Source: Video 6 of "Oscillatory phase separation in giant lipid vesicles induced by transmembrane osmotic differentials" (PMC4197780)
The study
The authors make giant unilamellar vesicles, closed synthetic lipid membranes with no cells or proteins, fill them with sugar solution, dilute the outside bath with water, and follow the membranes by fluorescence microscopy.

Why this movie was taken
Most of the study uses POPC, sphingomyelin and cholesterol. This movie tests another mixture, DOPC:DPPC:cholesterol (5:2:3), described as a single liquid state without a net osmotic difference and thought not to contain nanodomains above 20°C. Vesicles contain 200 mM sucrose and are diluted in MilliQ water at 23°C. The membrane dye is 0.5 mol% Rho-DPPE, which prefers the liquid-disordered phase. Wide-field images, one panel. The caption says pseudo-coloured yellow, but the frames are greyscale. The printed clock runs from 00:00 to 02:51 (probably min:s) over 500 frames, about 0.34 s per frame, whereas the caption says 1 s; the reason is unclear. Scale bar 10 µm.

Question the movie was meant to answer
In this mixture, how is the dye distributed over the membranes in the diluted bath, and does its distribution or the vesicles' size change with time?

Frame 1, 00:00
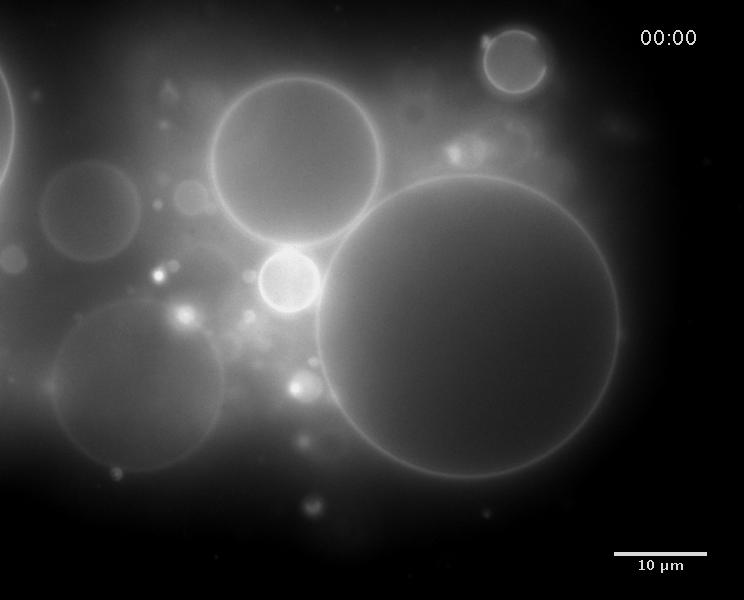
These are giant unilamellar vesicles: closed bilayers of DOPC, DPPC and cholesterol around 200 mM sucrose, with no proteins or metabolism. Water crosses such a bilayer far more readily than sucrose, so in a dilute bath water should enter, swell each vesicle and stretch its membrane. Lipid bilayers tolerate only a few percent area strain. In other work, a stressed vesicle opens a transient pore, expels some solute, reseals and swells again. The experiment asks whether tension also reorganises the lipids: Rho-DPPE would be depleted from any liquid-ordered domains, leaving dim patches in a brighter disordered membrane.

The larger vesicles, up to about 32 µm across, are round and smooth-edged, as expected for taut membranes, although one frame cannot measure tension or show swelling. Rho-DPPE follows the largest vesicle's rim without an obvious gap, so no large domain is resolved there; its graded brightness probably reflects out-of-focus light from neighbours. The roughly 7 µm vesicle beyond it differs: its rim is interrupted along one side, possibly a dye-poor domain already present. A real hole is less likely, because a gap this wide should reseal quickly. How long these vesicles have been in the diluted bath is unknown, so this is not necessarily their unstressed state.

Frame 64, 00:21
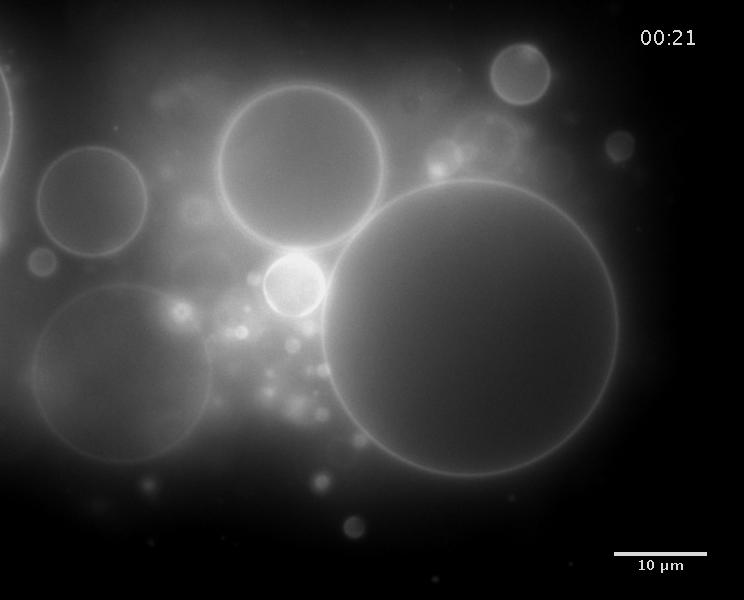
The largest vesicle probably completes the end of one swell-burst cycle, and its lipid organisation follows. Its diameter creeps up by about 1% over the first 12 s as water enters, and its Rho-DPPE rim breaks into dashes from about 5 s. At 12 s it shrinks by 3.7% (32.7 to 31.5 µm, about 11% of its volume) between consecutive images, and the rim is even within about 1 s. Osmotic tension favours separation into ordered domains in other vesicles (PMC10223986); here a transient pore probably released solution, relaxed the membrane and let the lipids remix. The pore and escaping sucrose are not seen.

The neighbouring large vesicle shrinks first, at about 8 s, by nearly 5% (some 14% of its volume) without a dashed rim beforehand, so visible domains are not required for a burst. The roughly 7 µm vesicle may shrink about 3% at 18 s. These staggered drops argue against a focus shift. The small vesicle's initial gap is gone within about 3 s, long before that drop, while the vesicle turns; rotation of a domain out of the rim fits better than remixing. The larger outline at the far side reflects its rim coming into focus.

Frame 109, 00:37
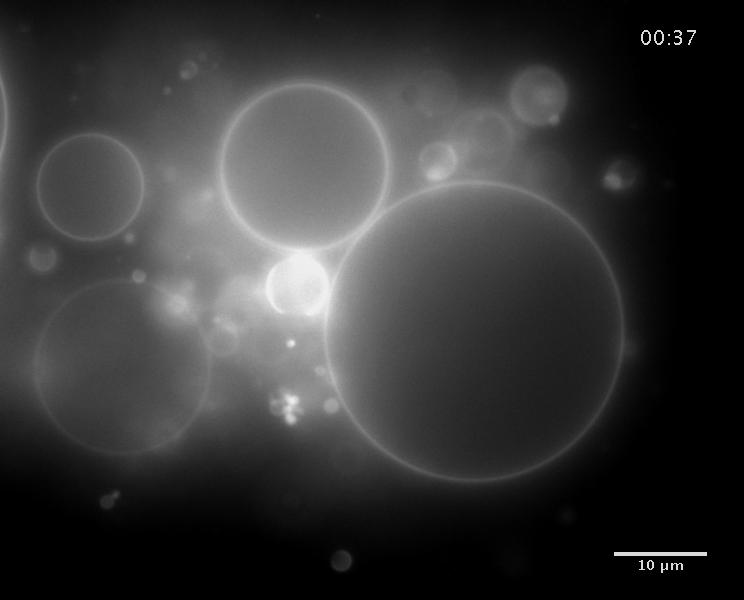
The vesicles are in different phases of repeated swell-burst cycles. The largest, having resealed after its earlier drop, grows steadily by about 1% in diameter, 2% in area, as expected from renewed water entry. Its Rho-DPPE rim stays continuous, so any domains are still too small to resolve, perhaps because tension is still low.

The roughly 12 µm vesicle runs the end of a full cycle. It swells by about 2% between 21 and 34 s, and its rim develops dye-poor breaks from about 23 s that widen to micrometre gaps. At 34 s its diameter drops 4.3% (11.8 to 11.3 µm, some 12% of its volume) within one image interval, and the rim is even within about 1 s. This repeats in a smaller membrane the sequence seen in the largest one: swelling, demixing, sudden loss through a probable pore, then remixing. The dim vesicle below it also shrinks suddenly, by about 3.4% at 29 s, staying round, though its faint rim hides any domains.

The roughly 7 µm vesicle drifts out of focus by 37 s, so its changing rim says little about its domains here.

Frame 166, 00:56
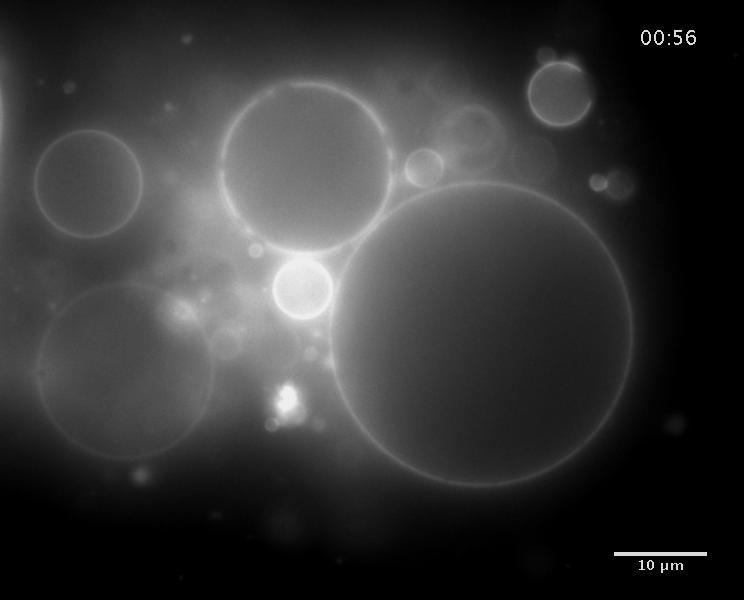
The bright vesicle wedged beneath the two large ones probably bursts and reseals. Two broad dye-poor stretches open in its Rho-DPPE rim and drift around it through 49 s; then its diameter falls about 5% (6.45 to 6.1 µm, some 14% of its volume) between consecutive images, and the gaps fade within about 1 s. Vesicles of about 6, 12 and 32 µm have now all paired shrinkage with loss of domains, which strengthens the case that tension holds the domains apart and a brief, unseen pore releases them.

The adjoining large vesicle is in the opposite phase. Its diameter grows about 2.5% (17.8 to 18.2 µm) and its continuous rim breaks into bright and dim dashes from 51 s, more distinct by 53-56 s. Swelling has probably raised tension enough for small liquid-ordered domains to reach resolvable size.

The largest vesicle also swells by over 1%, yet its rim stays essentially continuous. The outlying 7 µm vesicle comes back into focus by 46-50 s with an even rim and no shrinkage, then shows a wide dye-poor gap by 56 s. A persistent domain turning in and out of the rim explains this more simply than bursting and remixing.

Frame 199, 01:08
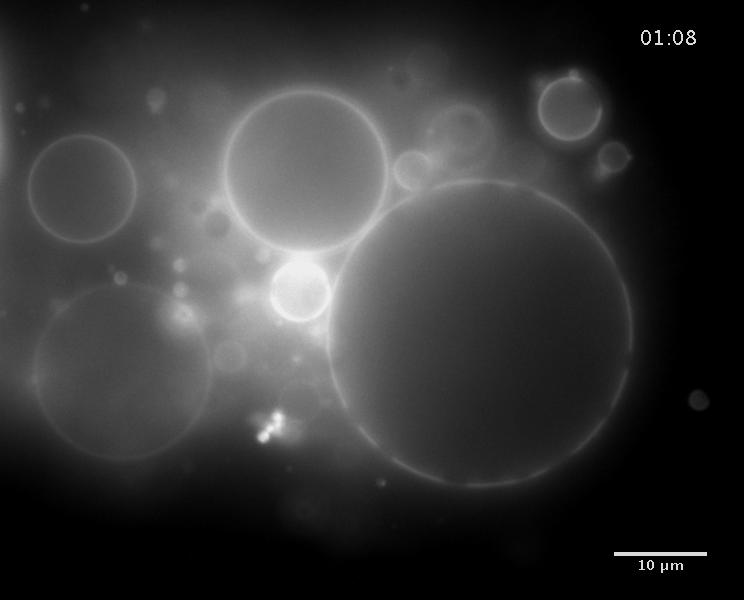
The adjoining large vesicle now probably completes its swell-burst cycle. Its Rho-DPPE rim is still dashed at 59 s; at 60 s its diameter falls 5.5% (18.3 to 17.3 µm), a volume loss near 16%, within one image interval, and the rim is nearly even within 1 s. It then stays near that size, regrowing only slowly, as expected if a brief, unseen pore resealed. The drop implies about 11% less apparent area, beyond the 2-6% that membranes stretch before lysis in other work (PMC10859933), so smoothed-out undulations or hidden folds probably supply part of the area. The membrane remains round to within about 0.05 µm, so no visible slack is left. It had also regrown past its previous bursting size, which argues against lasting loss of membrane at the earlier drop.

The largest vesicle follows the opposite course. It grows by nearly 1%, and faint breaks in its rim from about 58 s become distinct bright and dim dashes by 66-68 s, so liquid-ordered domains have become resolvable and probably grown by merging. The touching vesicles are in opposite states in the same bath, which points to each membrane's own tension as the control.

The outlying 7 µm vesicle's rim evens out at about 60 s and looks gapped again by 68 s, but its size change is near the measurement limit.

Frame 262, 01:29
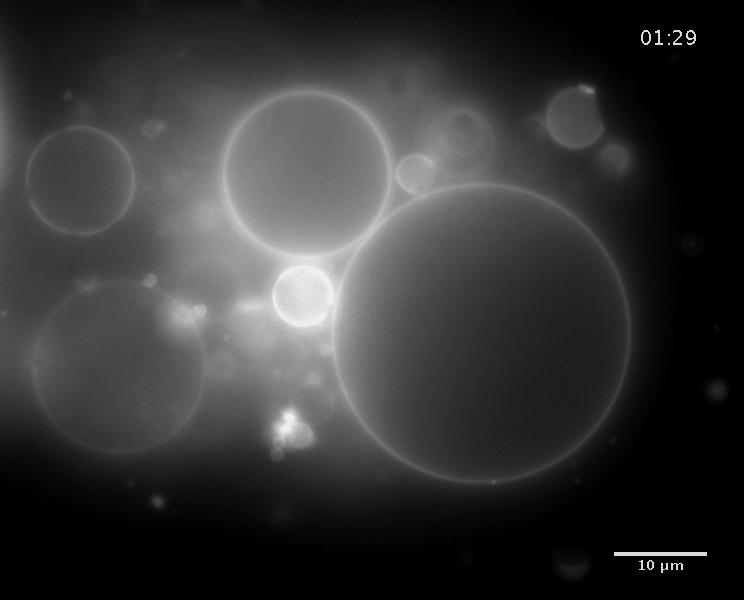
The largest vesicle now completes its second swell-burst cycle in the movie. At 69 s its diameter falls 3.6% (32.7 to 31.5 µm, over 10% of its volume) between consecutive images. Faint traces of its dashed Rho-DPPE rim outlast the shrinkage and are gone within about 1 s. The order, shrinkage first and mixing just after, fits a brief, unseen pore relaxing the membrane so that ordered and disordered lipids diffuse together. The previous drop came about 57 s earlier, from a dashed rim at the same diameter. The vesicle then slowly regains about 1% with a continuous rim, as expected after resealing.

The adjoining vesicle regrows 2-3% (17.3 to 17.8 µm) without visible domains, so its tension is probably still too low. The dim far vesicle shrinks by about 3.5% at 89 s in one step while staying round, some 60 s after its last such drop, so it too probably bursts. The roughly 12 µm vesicle develops dye-poor breaks in its rim from about 83 s, about 50 s after its own burst.

The outlying 7 µm vesicle loses most of its visible rim from 79 s and keeps a bright cap; a large dye-poor domain is possible, but it is also out of focus.

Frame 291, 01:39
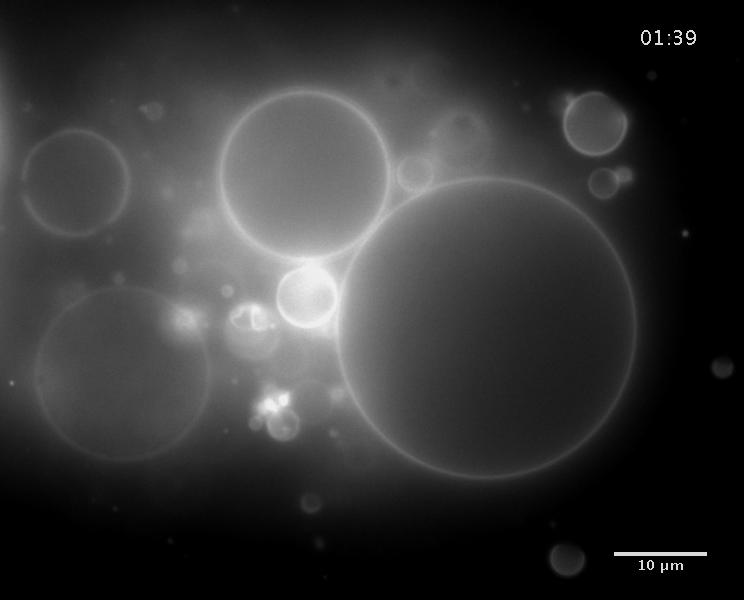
The larger vesicles are in the slow swelling phase of their cycles, with water probably entering and tension building below the level needed for visible domains. The adjoining vesicle grows by about 1% (roughly 17.8 to 18.0 µm) and remains short of the 18.3 µm at which it last shrank. The largest, about 30 s after its drop, gains about 0.6%, small but steady. Both keep continuous Rho-DPPE rims, and neither bursts.

The roughly 12 µm vesicle is further along. It keeps clear dye-poor gaps on its outer side, one more than a micrometre wide by 92 s, and does not shrink suddenly, so its domains persist under tension rather than flickering. Slight blur by 98-99 s softens these gaps without removing them.

The outlying 7 µm vesicle loses its truncated side and regains a nearly complete rim by 98-99 s. Domain remixing is possible, but its neighbour sharpens too and no shrinkage accompanies the change, so rotation or refocusing could explain it.

Beside the brightest vesicle, a membrane's bright streak becomes a branched loop enclosing dimmer areas. This could be disordered lipid around dye-poor domains, or folded membrane turning into focus.

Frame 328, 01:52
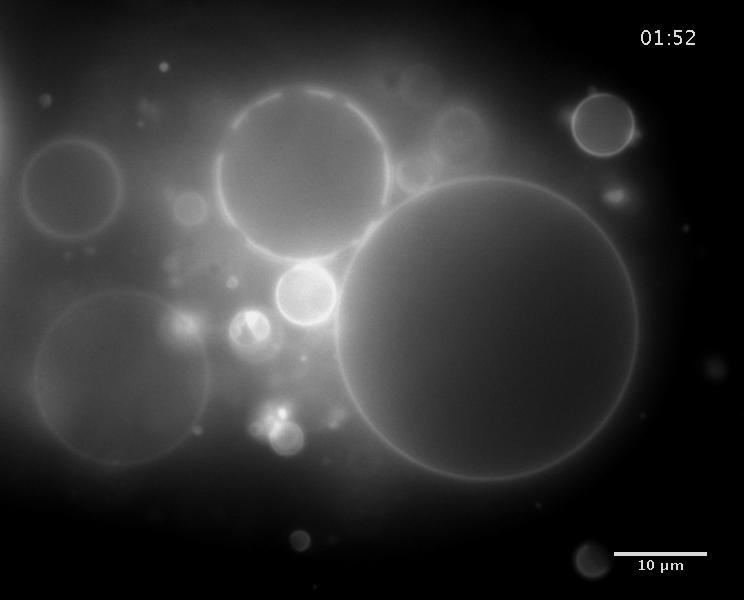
The adjoining large vesicle has re-entered the high-tension part of its cycle, about 50 s after its last drop. It swells by over 1% (roughly 18.0 to 18.2 µm), nearly to the size at which it last burst. Its Rho-DPPE rim shows faint breaks from about 102 s and longer, distinct dashes by 112 s, so liquid-ordered domains probably nucleate and then merge. They return at about 18.0 µm, within 0.5% of the diameter at which they appeared in the previous cycle. This favours a tension threshold over slow, irreversible demixing.

The roughly 12 µm vesicle probably bursts: its rim stays gapped until 110 s, then its diameter falls about 6-8% between consecutive images and the gaps fade within 1-2 s. Slight defocus makes the amount approximate. The bright vesicle beneath probably bursts too: a very large dye-poor region opens in it at about 102 s and vanishes at about 106 s, with a roughly 3% drop in diameter. The largest vesicle gains under 1%, and its rim stays continuous.

The membrane with the branched loop now appears as a round vesicle with dim patches between bright wedges. This favours dye-poor domains seen face-on over the folded membrane considered earlier.

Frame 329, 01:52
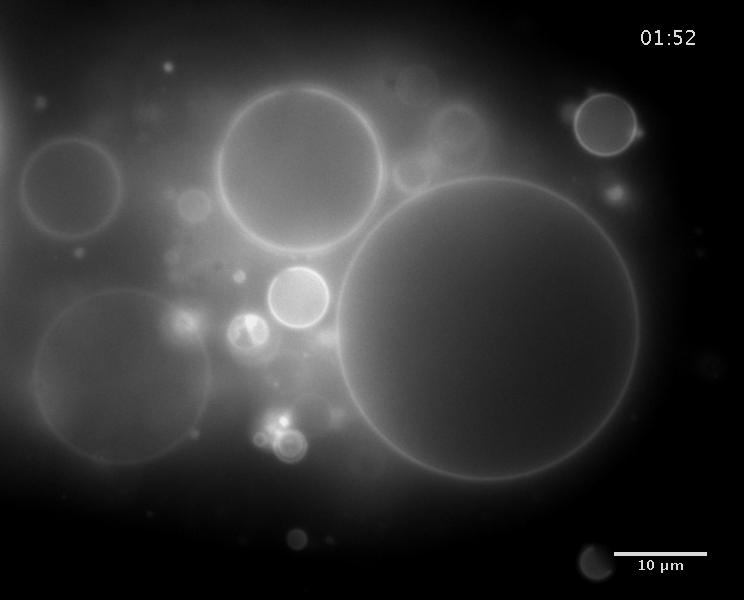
The adjoining large vesicle bursts and reseals, completing its second clear swell-burst cycle of the movie. Its diameter falls about 4.8% (roughly 18.2 to 17.3 µm, some 14% of its volume) between two consecutive images within the same clock second. Its dashed Rho-DPPE rim becomes almost even, but a faint break remains where a domain had been. The volume is thus lost at least as fast as the domains dissolve, as expected if relaxation of tension comes first and lipid diffusion across micrometre-sized domains follows. The pore is not seen, but such rapid volume loss requires bulk outflow rather than slow permeation.

Its last burst was about 52 s earlier and began from nearly the same size, supporting a repeatable lysis tension. The largest and outlying vesicles keep their sizes, and the small patchy vesicle keeps its dye-poor areas, so neither a bath-wide change nor refocusing explains this.

The bright vesicle beneath separates from both large neighbours by about 1 µm, and the two large vesicles part by a similar distance; recoil or expelled solution may have moved them.

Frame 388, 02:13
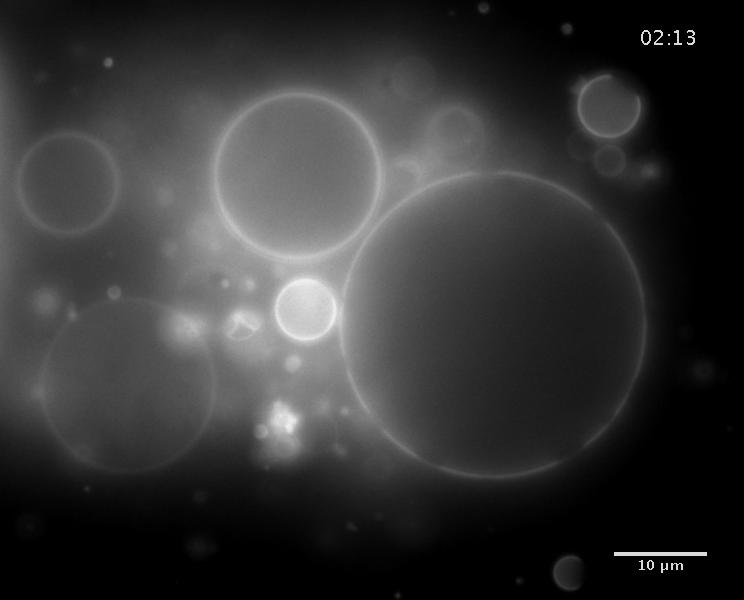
The largest vesicle has re-entered the high-tension phase of its third observed cycle. It swells slowly, about 1% (roughly 32.3 to 32.7 µm), and its Rho-DPPE rim develops faint breaks from about 116 s, then distinct bright and dim dashes by 121-133 s. Liquid-ordered domains have probably nucleated and merged as water entry stretched the bilayer. They appear at about 32.4 µm, the diameter at which they appeared in both earlier cycles, which points to a reproducible area strain, and so probably tension, for demixing. The vesicle has now reached the 32.7 µm at which it last burst, yet no shrinkage is seen, so bursting is less tightly tied to size than demixing is. About 63 s have passed since that burst, against about 57 s for the previous interval. The swelling rate is some 14% lower than in the previous cycle, which fits solute loss weakening the osmotic drive.

The adjoining vesicle, recently relaxed, regrows only about 1% (17.4 to 17.6 µm) with a continuous rim. The two neighbours have thus swapped phases again.

The outlying 7 µm vesicle's rim is gapped at 116 s, complete by 123-126 s and gapped again by 133 s. Without an established drop in size, a persistent domain rotating through the rim is the simplest reading.

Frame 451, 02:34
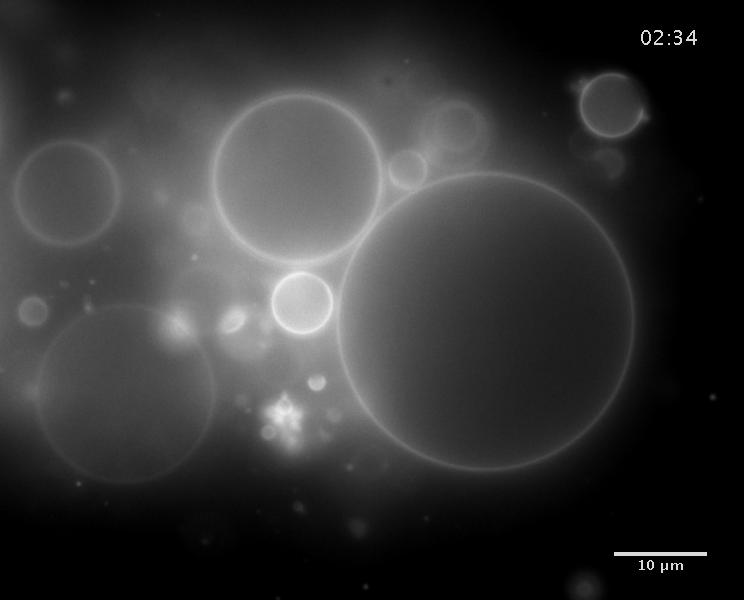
The largest vesicle completes its third swell-burst cycle of the movie. Dye-poor breaks in its rim become longer by 142 s, averaging about 2.4 µm against 1.4-2 µm before the earlier bursts, as it reaches about 32.9 µm. Domains have had about 26 s to merge this time, roughly twice as long as in the previous cycle. At 142 s the diameter falls to about 31.6 µm between consecutive images, a loss of 4% (over 11% of the volume). Traces of the gaps linger for 1-2 s before the Rho-DPPE rim is even. A brief, unseen pore probably released solution, and the relaxed lipids remixed. The interval since the last burst is about 73 s, up from 57 s, while the bursting size is only about 0.5% larger. With the slower swelling already noted, this strengthens the case that lost sucrose weakens the osmotic drive, so a similar strain takes longer to reach.

The adjoining vesicle regrows about 2% with a continuous rim. The roughly 12 µm vesicle enlarges about 3%, consistent with refilling after its burst, though focus may contribute.

The bright vesicle's rim breaks up at 136-143 s and evens by 147 s without measurable shrinkage, so a burst is not established there.

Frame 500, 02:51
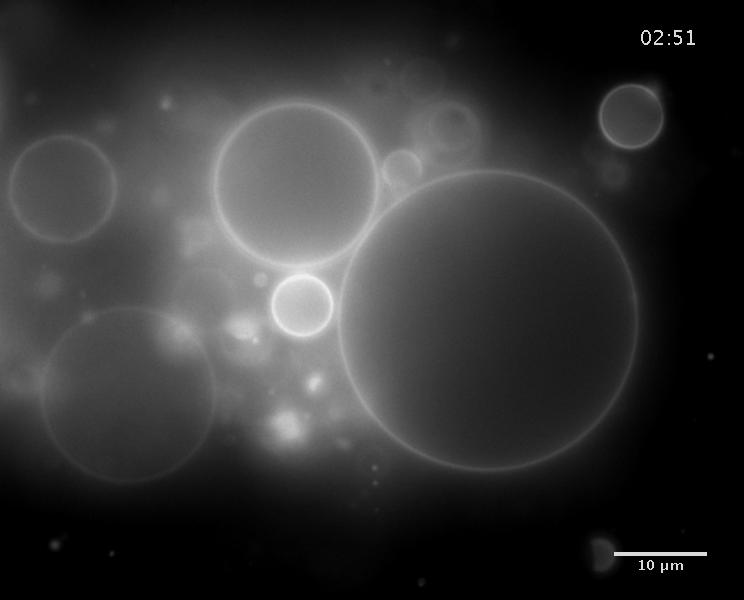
The adjoining large vesicle probably bursts and reseals once more. Its rim, continuous until then, shows a few short dye-poor breaks from about 158 s; at 161 s its diameter falls 4.4% (18.0 to 17.2 µm), a loss of about 13% of its volume, between consecutive images, and the breaks vanish. Domains again appeared at about 18.0 µm, but the burst followed within about 2-3 s, against 9-11 s in its previous two cycles, so they had little time to grow. Its bursts are about 52, 52 and 49 s apart, without the lengthening seen in the largest vesicle. Its swelling has nevertheless slowed by about a quarter since its first full cycle. It keeps time because each of its last two bursts came at a smaller size (18.3, 18.2, then 18.0 µm), so less refilling was needed. Falling osmotic drive is therefore shared by both vesicles.

The largest vesicle, recently relaxed, regains just under 1% with a continuous Rho-DPPE rim. The dim far vesicle shrinks about 4% at 163 s in a single step, about 74 s after its last drop, which came 60 s after the one before.

The outlying 7 µm vesicle shows a dye-poor stretch whose bright border crosses inside its outline by 166 s; the rim is almost complete by 171 s without shrinkage. A persistent domain rotating toward face-on fits better than remixing after a burst.

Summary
These protein-free vesicles behave as osmotic relaxation oscillators. Water probably enters through the bilayer faster than sucrose leaves, so each vesicle swells slowly, by 4-6% in diameter over a full cycle, and its membrane tightens. It then shrinks within one image interval (about 0.3 s on the printed clock), which points to a brief, unseen pore that expels solution and reseals, after which swelling resumes. The largest vesicle dropped 3.6-4% at 12, 69 and 142 s. Its neighbour dropped 4-6% at 8, 60, 112 and 161 s. The dim far vesicle (29, 89, 163 s), the 12 µm one (34, 110 s) and the bright one (49 s, probably 106 s) dropped too.

Lipid organisation follows this cycle. Late in swelling, the Rho-DPPE rim breaks into dashes, probably as dye-excluding ordered domains nucleate and merge; within about 1-2 s after shrinkage it is even again. This showed in the largest vesicle at 5-12, 58-69 and 116-142 s, and in its neighbour at 51-60, 102-112 and, briefly, 158-161 s. In other work, osmotic tension likewise promotes demixing (PMC10223986). Touching vesicles cycled out of phase, so each membrane's own tension, rather than the shared bath, probably sets the timing.

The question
In this mixture the dye alternates between an even and a patchy distribution, and vesicle diameter oscillates with it. The movie answers this clearly for the two largest vesicles and well for the 12 µm one. Shrinkage comes first and the last dye-poor gaps fade just after it, as expected if loss of tension allows remixing. The neighbour's first drop had no visible domains before it, so demixing is not required for a burst. Support is partial for the dim vesicle, whose faint rim hides domains, and for the outlying 7 µm one, where focus and rotation interfere. Tension and pores are inferred. There is no undiluted control of this mixture, and the clock disagrees with the caption, so the order of events is safer than absolute durations.

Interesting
1. Domains appear at almost the same diameter each cycle: 32.5, 32.4 and 32.4 µm in the largest vesicle, and 18.1, 18.0 and 18.0 µm in its neighbour's last three cycles. Time from there to the burst varies from about 2 to 26 s, and the largest domains followed the longest wait. Demixing may have a sharp strain threshold, while pore opening is partly a matter of chance. Confidence is moderate. Test: hold vesicles at chosen tensions by micropipette, watching for domains and timing rupture.

2. Swelling slowed from cycle to cycle in both large vesicles, as sucrose loss predicts. The largest vesicle's interval lengthened from 57 to 73 s and the dim one's from 60 to 74 s, but the neighbour's stayed at 49-52 s because its last bursts came at smaller sizes. Its lysis tension may have fallen, or pores opened earlier by chance. Confidence is moderate for the slowing, low for the cause. Test: record longer under constant perfusion, measuring internal solute.

3. Some small vesicles kept dye-poor regions without clear cycling: the patchy one near the brightest vesicle, one near the scale bar with one dim side that turns in and out of view, and probably the outlying 7 µm one. Their composition may lie closer to phase separation. Confidence is moderate for persistent heterogeneity, low for the cause. Test: image them in 3D in matched osmolarity, vary temperature, and add a second dye preferring ordered lipid.

